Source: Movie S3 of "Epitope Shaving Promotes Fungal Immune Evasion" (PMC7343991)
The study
The authors grow the fungus Candida albicans with or without lactate, a host-derived signal, and test whether the exoglucanase Xog1, an enzyme that cuts β-1,3-glucan (a cell wall sugar polymer recognised by immune cells), affects how immune cells respond to the fungus.

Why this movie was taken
It is one of a set comparing wild-type and xog1Δ (XOG1 deleted) yeast, grown on glucose or glucose plus lactate; this one is xog1Δ grown on glucose alone. The yeast were inactivated with thimerosal before being mixed 3:1 with mouse bone marrow-derived macrophages. Single greyscale transmitted-light view, with no fluorescent marker described, from a spinning disk microscope. The methods give one image every 2 min for 2 h; the file has 45 frames, fewer than that implies, so the exact time per frame is unsure. No clock or scale bar is visible in the supplied frames. The condition comes from the caption and file number, not from a label in the frames.

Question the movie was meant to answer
How do macrophages interact with xog1Δ yeast grown without lactate, and do they take them up, and how many?

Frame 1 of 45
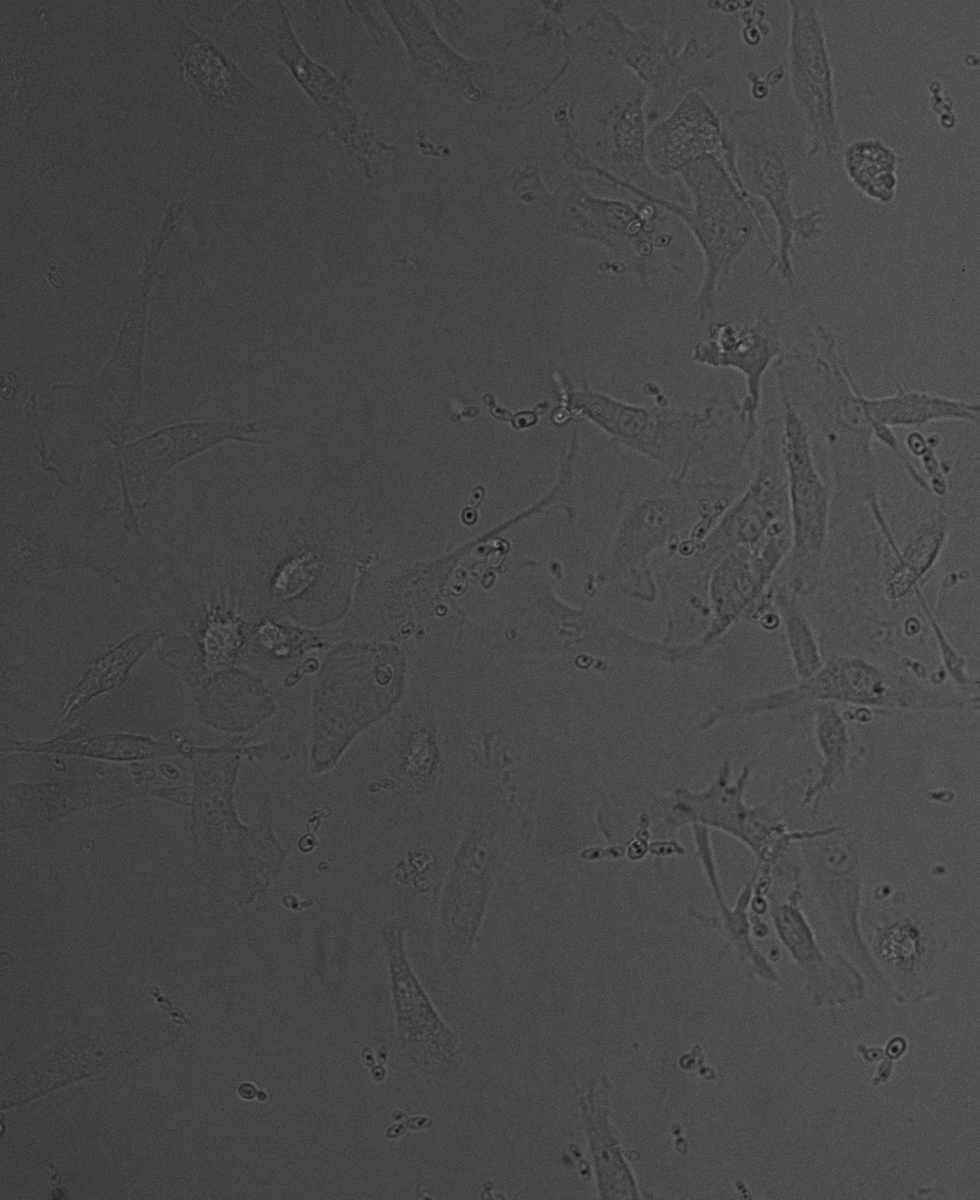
Bone marrow-derived macrophages are about to meet *Candida* that cannot fight back: thimerosal has inactivated the yeast, so they should neither bud nor form hyphae, and any capture must come from the macrophages. In other work, macrophages recognise β-1,3-glucan in the fungal wall largely through Dectin-1, which triggers Syk signalling and drives actin to push a membrane cup around the particle until it closes as a phagosome. An outer mannan layer normally hides much of this glucan, and Xog1 can trim what is exposed. Without Xog1, these cells might therefore display more glucan and be easier to recognise, which the movie can test only by comparison with its wild-type and lactate partners.

At the start, most macrophages are flat and adherent, many drawn out into long processes, while a few are compact and granular or carry ruffled, spiky edges, suggesting active membrane. The yeast lie singly, as budded pairs and in short chains, presumably formed before inactivation. Many are still free in cell-poor areas, but others already touch macrophages, including a cluster at one cell's margin and a chain at another's tip. One compact, ruffled macrophage contains bright, rounded bodies that may be yeast already taken up, though transmitted light alone cannot separate internalised from overlying cells.

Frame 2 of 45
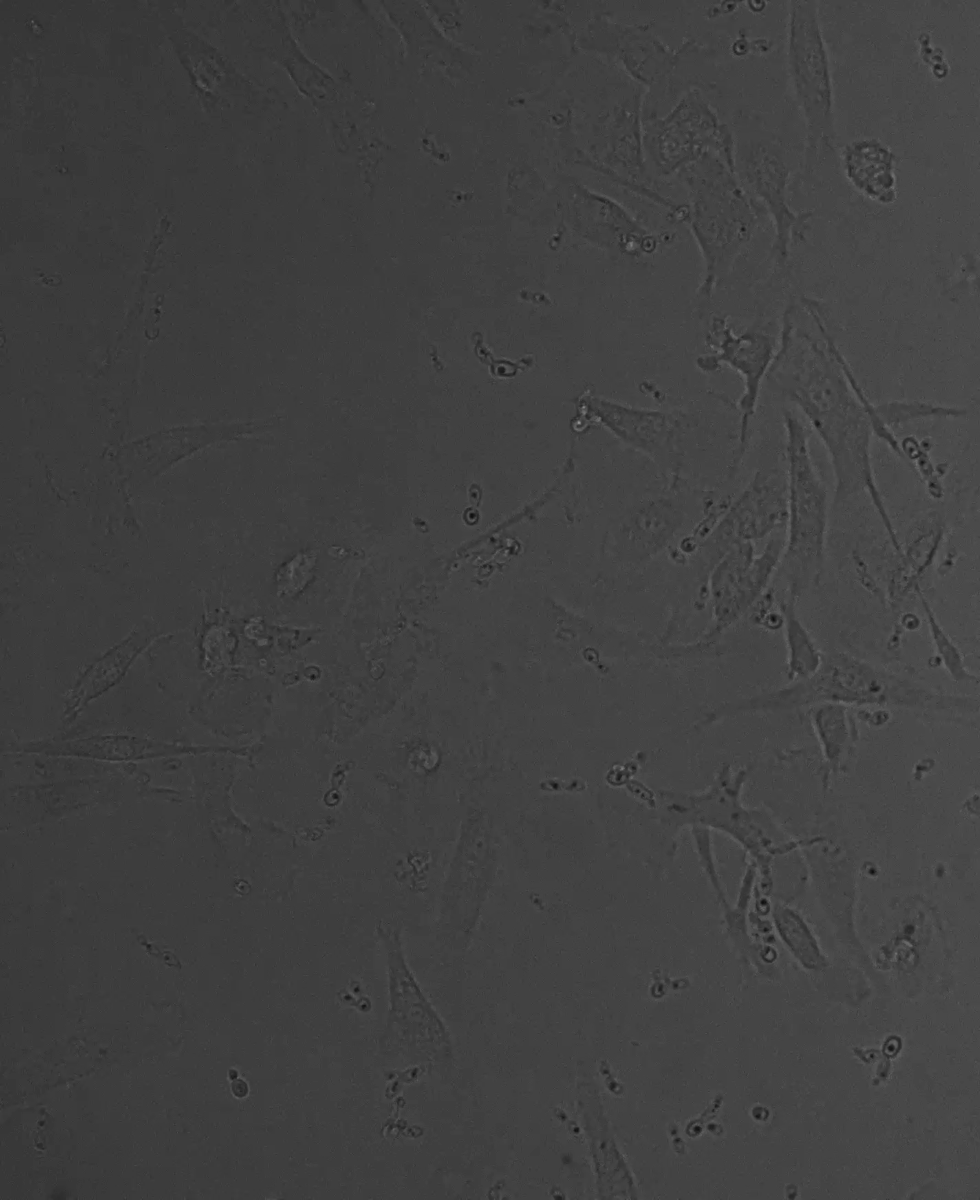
The macrophages are remodelling their margins, and contact is starting to separate held yeast from loose ones. Free yeast and chains shift position by different amounts, while many lying against macrophages barely move. Because inactivated yeast cannot swim, fluid motion probably carries the loose ones, and adhesion may hold the others.

The spiky macrophage gains a partner this way: a branched yeast cluster comes alongside and one arm now meets the cell's tip. The tip extends only slightly, so most of the approach belongs to the yeast, and the cluster's opposite arm appears to have separated. At another macrophage's tip, a bright yeast remains while the neighbouring chain seems to have drifted off, so that chain was probably lying nearby rather than firmly bound.

Elsewhere, one macrophage shortens its trailing processes and the compact, ruffled one reshapes its projections, probably through actin turnover and actomyosin contraction. No engulfment can be followed yet, and a focus change makes the bodies inside the ruffled cell harder to judge.

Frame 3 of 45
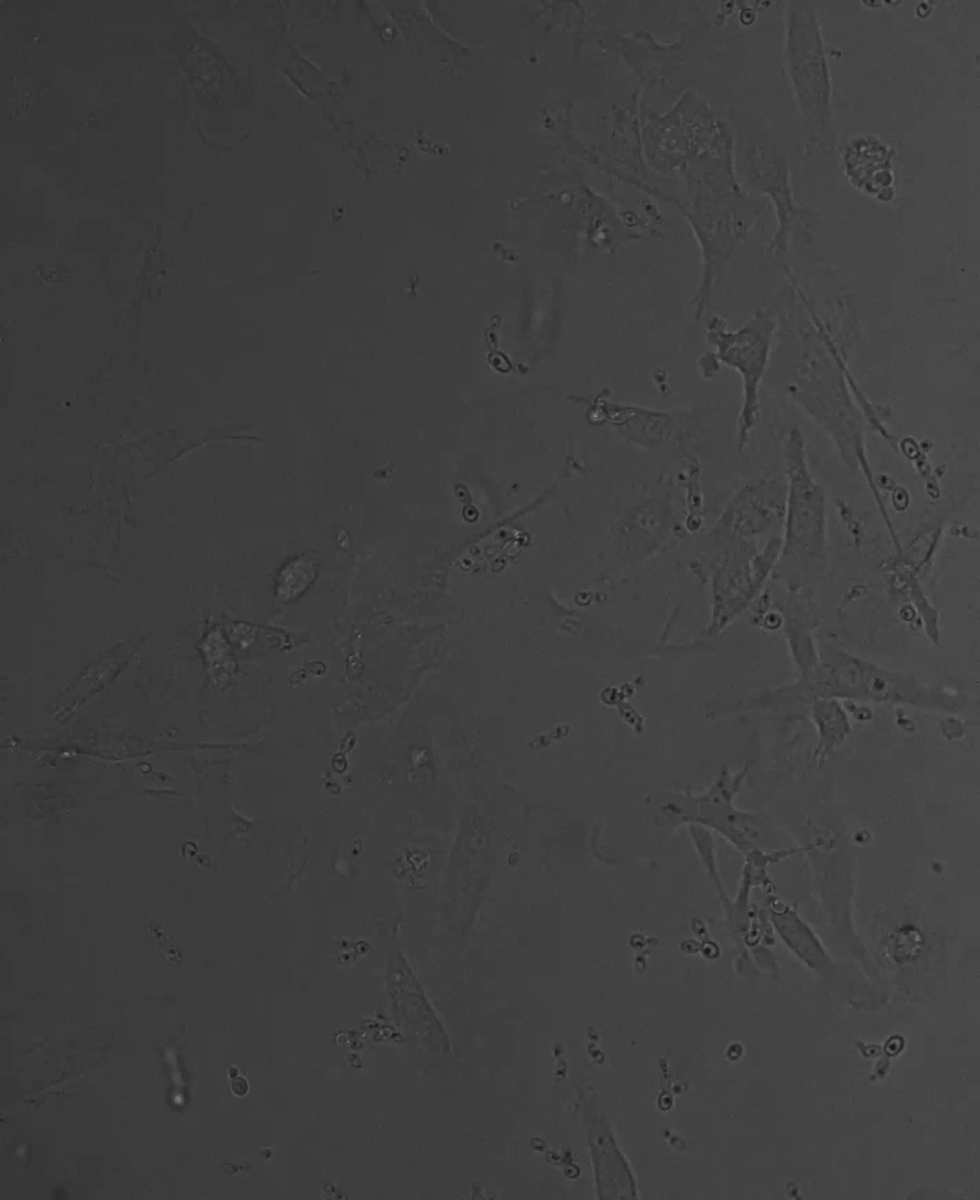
The macrophages keep probing with their margins, and only some contacts last. The branched yeast cluster at the spiky macrophage's tip has moved away as one piece while the macrophage stayed put, so I read too much into that contact: it was probably passive, made and undone by fluid motion. By contrast, the yeast cluster on the long, thin macrophage process and a single yeast beside a granular macrophage stay close to where they were, consistent with adhesion.

The best candidate for capture is the bright yeast at the other macrophage's tip. It now lies slightly inward, with a thin process reaching past it, so membrane may be advancing around it or actin flow may be drawing it along the surface; no closed phagosome can be made out. Another slender macrophage has pulled in its far end and now lies closer to a nearly stationary yeast, so here the macrophage, not drift, narrows the gap. The ruffled cell's projections have become blunter, consistent with rapid actin turnover.

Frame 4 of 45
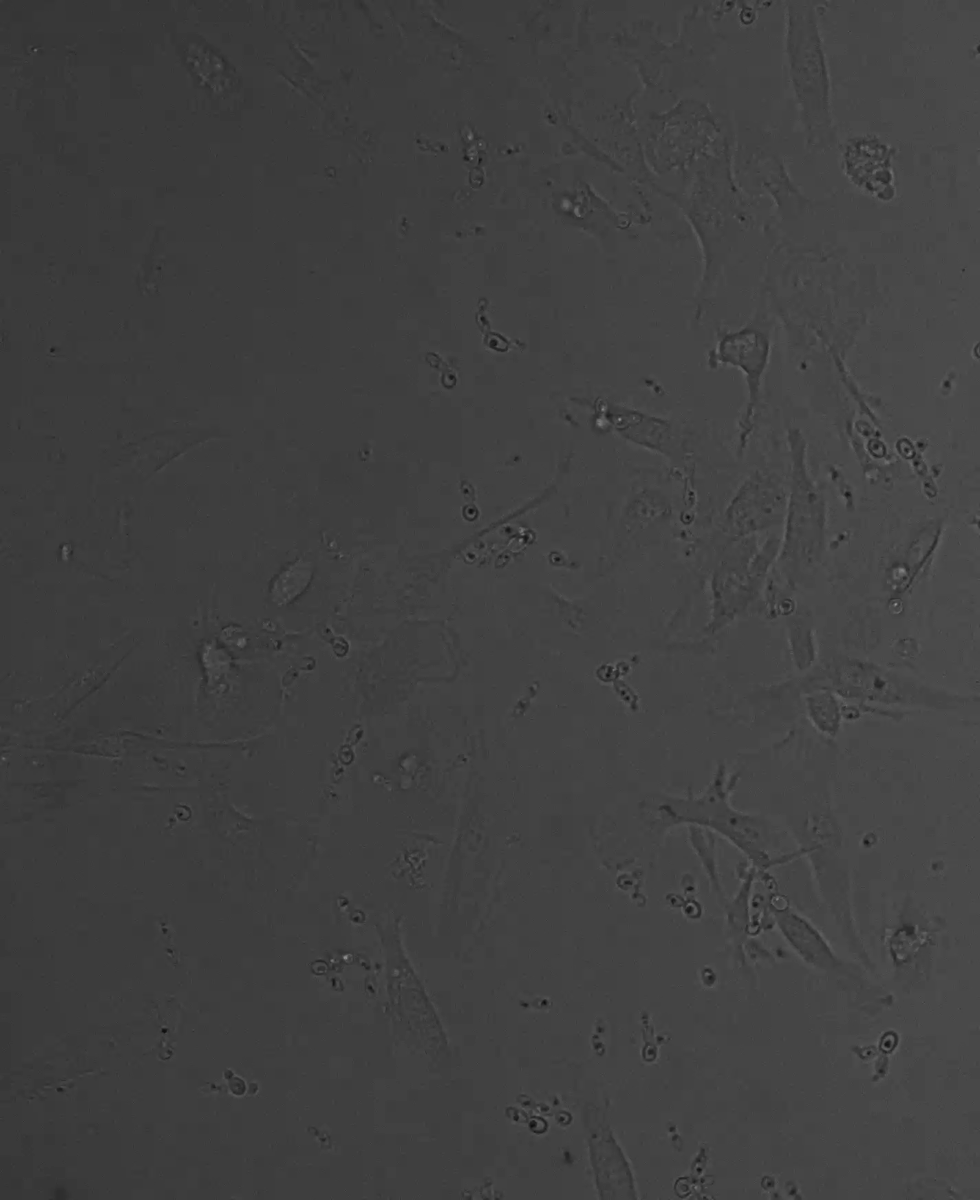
The macrophages are now contracting more than spreading, and this retraction may bring bound yeast with it. A macrophage near the slender one withdraws its long trailing process, and a budded yeast pair that had lain beside that process now sits at its shortened end. A neighbouring yeast chain hardly moves, which favours local pulling by the cell, probably actomyosin traction on an adherent particle, although chance drift of the pair remains possible.

The granular macrophage beside a single yeast shortens into a compact spindle, and the yeast, having shifted by less than its own diameter, now meets its tip. A bright round body lies within its outline; I cannot tell whether that body was swallowed, lies on top or is a vacuole. The ruffled macrophage, drawn out at one end into a tail, loses most of its side lobes and rounds up, and the bright bodies first seen over it are gone, so they were more likely lying on it than held as stable cargo. A small ragged neighbour rounds up too.

At the capture candidate, the bright yeast stays at the tip, with rounded bodies just inward of it, so contact is stable but engulfment is unproven.

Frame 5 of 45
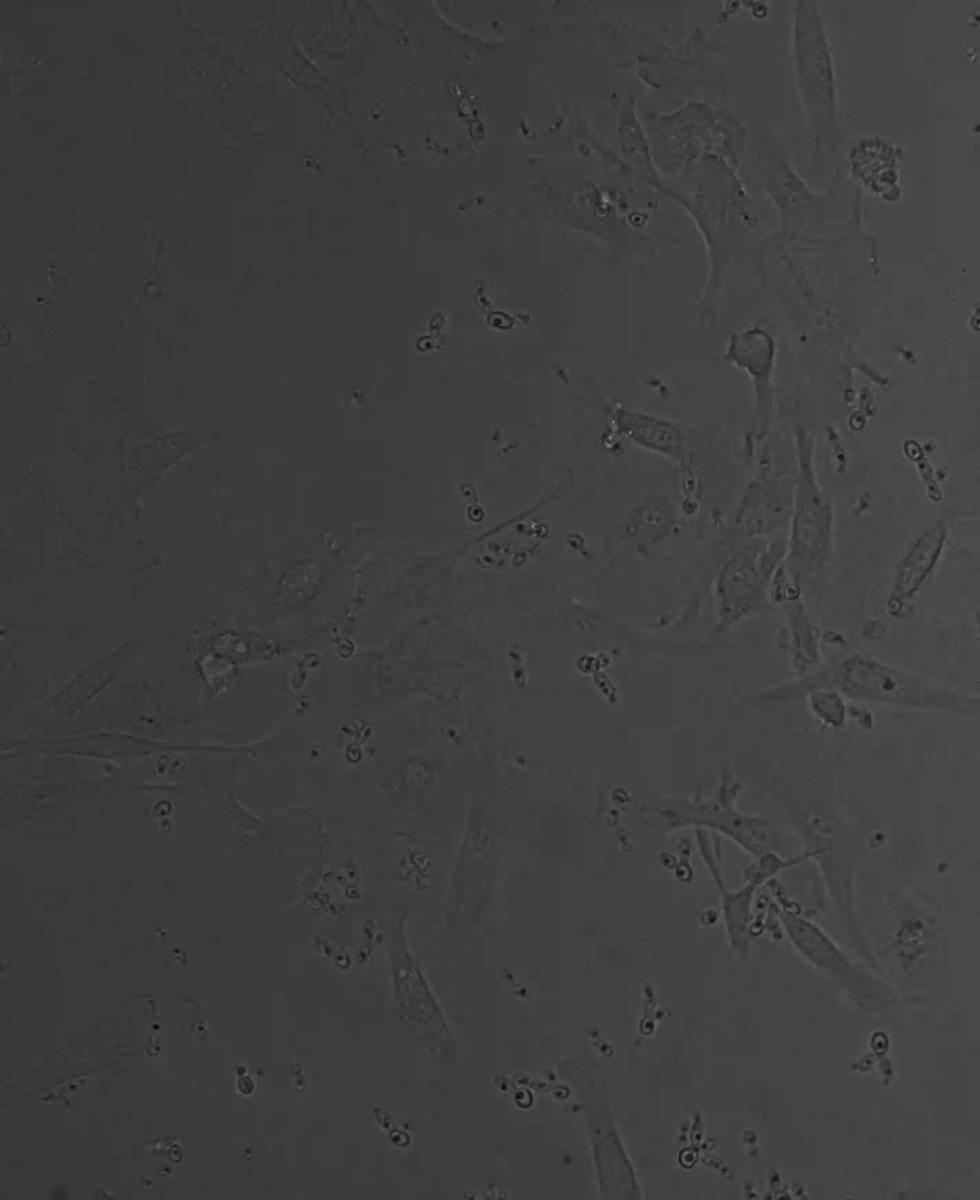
Two macrophages now hold yeast at their ends. The cell with the capture candidate has a thicker process at its opposite end, and a yeast chain lies closer to the body there, with a pale outline along it. This could be membrane advancing along the chain by actin assembly while contraction draws it in, but the outline does not prove a closed phagosome. At the first tip, the yeast stays attached yet sits more to the side of the cell, so its uptake has not clearly progressed.

The granular spindle broadens and its tip now overlaps the rim of its single yeast, a closer contact than before. The bright round body I noted inside it is no longer distinct; because focus has changed, neither its presence before nor its loss now shows uptake or digestion. Another yeast slips along the margin of a flat macrophage and settles into a concave edge between two cells, which adhesion or a small membrane fold could explain.

The tailed macrophage keeps a rounded head on a narrow tail, so retraction has not stopped it adhering.

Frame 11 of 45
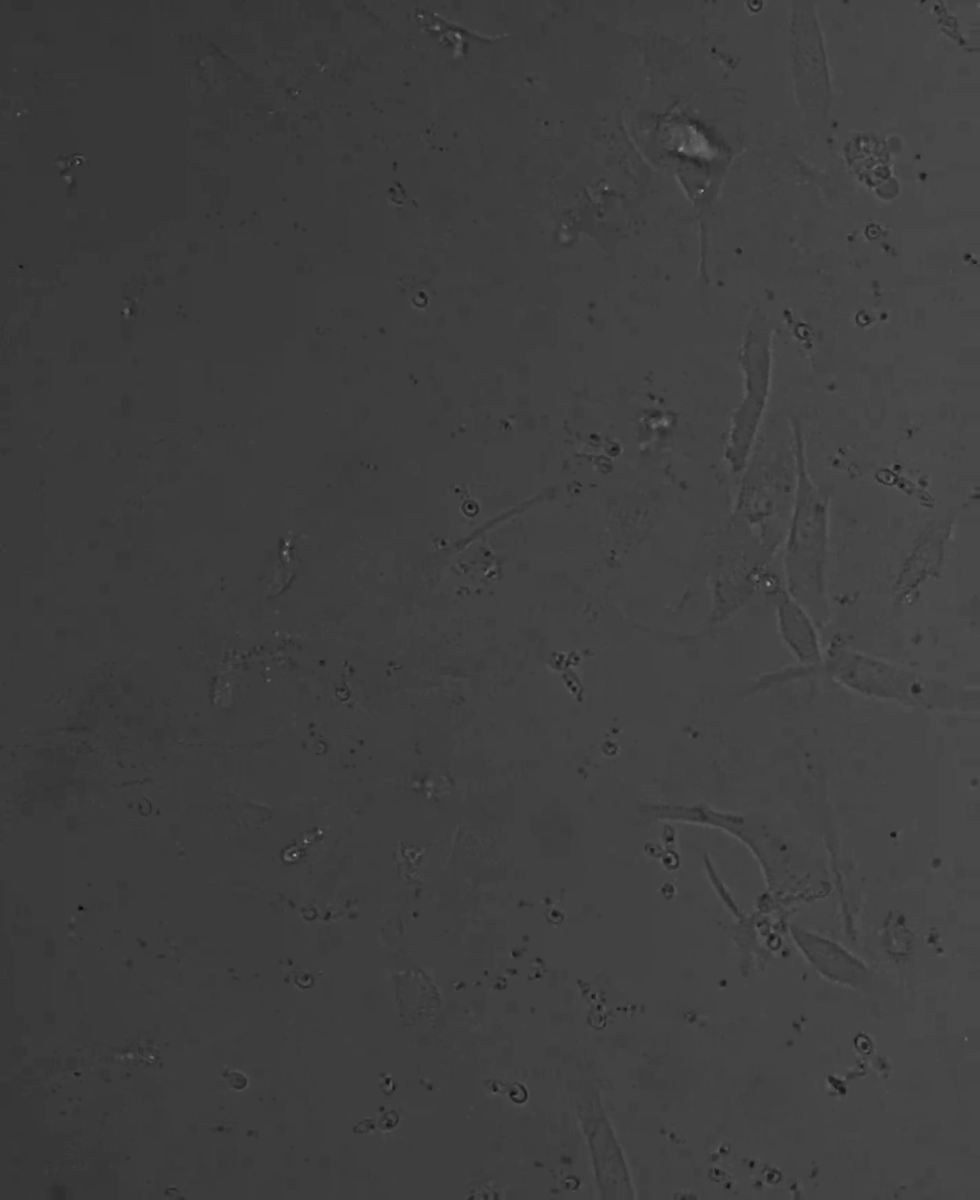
The granular macrophage gives the movie's clearest step toward uptake. Its tip, already overlapping one yeast, sends a dark margin along both sides of it; the yeast's sharp ring is then lost and a round, bright body sits within the tip and stays there. This takes about three to four frames, or 6–11 min, a reasonable pace for an actin-driven phagocytic cup; in other work macrophages took in UV-killed C. albicans within 15 min of contact (PMC3305454). Closure cannot be seen, so a yeast wrapped but still open to the medium remains possible.

Elsewhere, the tailed macrophage re-extends into a ragged strip, probably through renewed protrusion. A granular cell body, which had its own outline and pointed process over a broad sheet, pulls in that process and gathers into a raised, bright mass. The sheet below narrows to a triangle with a thin tail, so this is either one contracting cell or a second cell rounding on top of it.

The macrophage with fungal contacts at both ends loses its outline as yeast and bright material bunch, then part; uptake there is unproven. A compact macrophage packed with rounded bodies swells a smooth lobe, more like a slow bleb than a ruffle. Many loose yeast shift or leave focus, so their loss cannot be counted as phagocytosis.

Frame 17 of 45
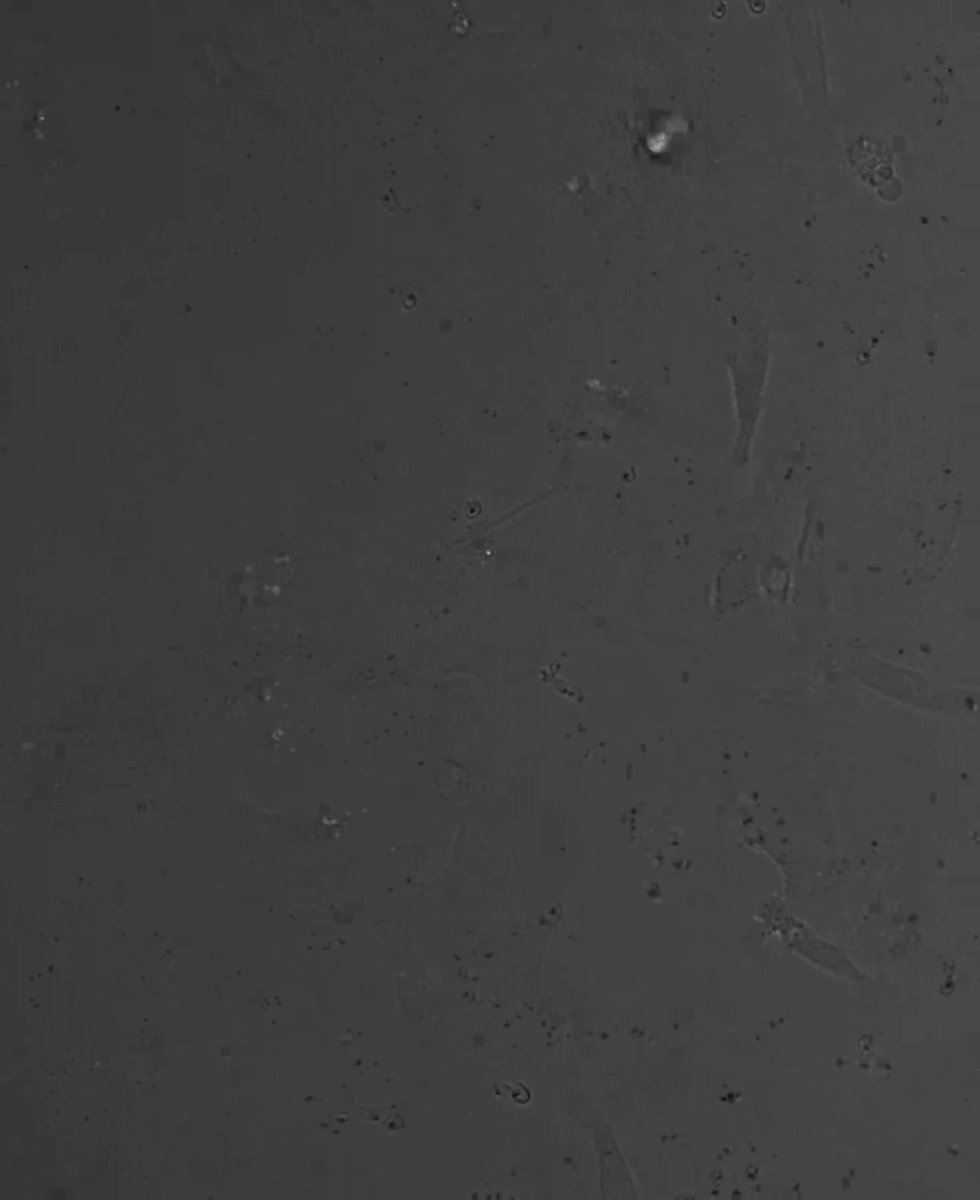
The raised macrophage becomes a compact, bright body, briefly rounded and now bearing a paler lobe. The thin tail of the sheet beneath goes first, but the sheet's corner and curved margin stay visible after the mass has balled up and only then fade, along with flat cells elsewhere. The mass therefore did not form by drawing in the whole sheet, and a cell rounding up on top of a flat neighbour fits at least as well as one spread cell contracting. Cortical actomyosin tightening would round it in either case. Rounding before division or early death are alternatives, and the lobe could be a bleb; no yeast is seen entering.

The re-extended strip macrophage stays elongated but tapers into a wedge, suggesting one end remains spread as the other narrows. The small bright body near the yeast chain moves to the chain's side and flattens; it may be a rounded cell, or yeast lying above the focal plane, which look similarly bright elsewhere. The compact macrophage keeps its rounded bodies and its smooth lobe without moving, which fits a blebbing or injured cell as well as one holding cargo. Other outlines fade and yeast become dark dots as focus and image detail decline, so neither retraction nor uptake can be inferred there.

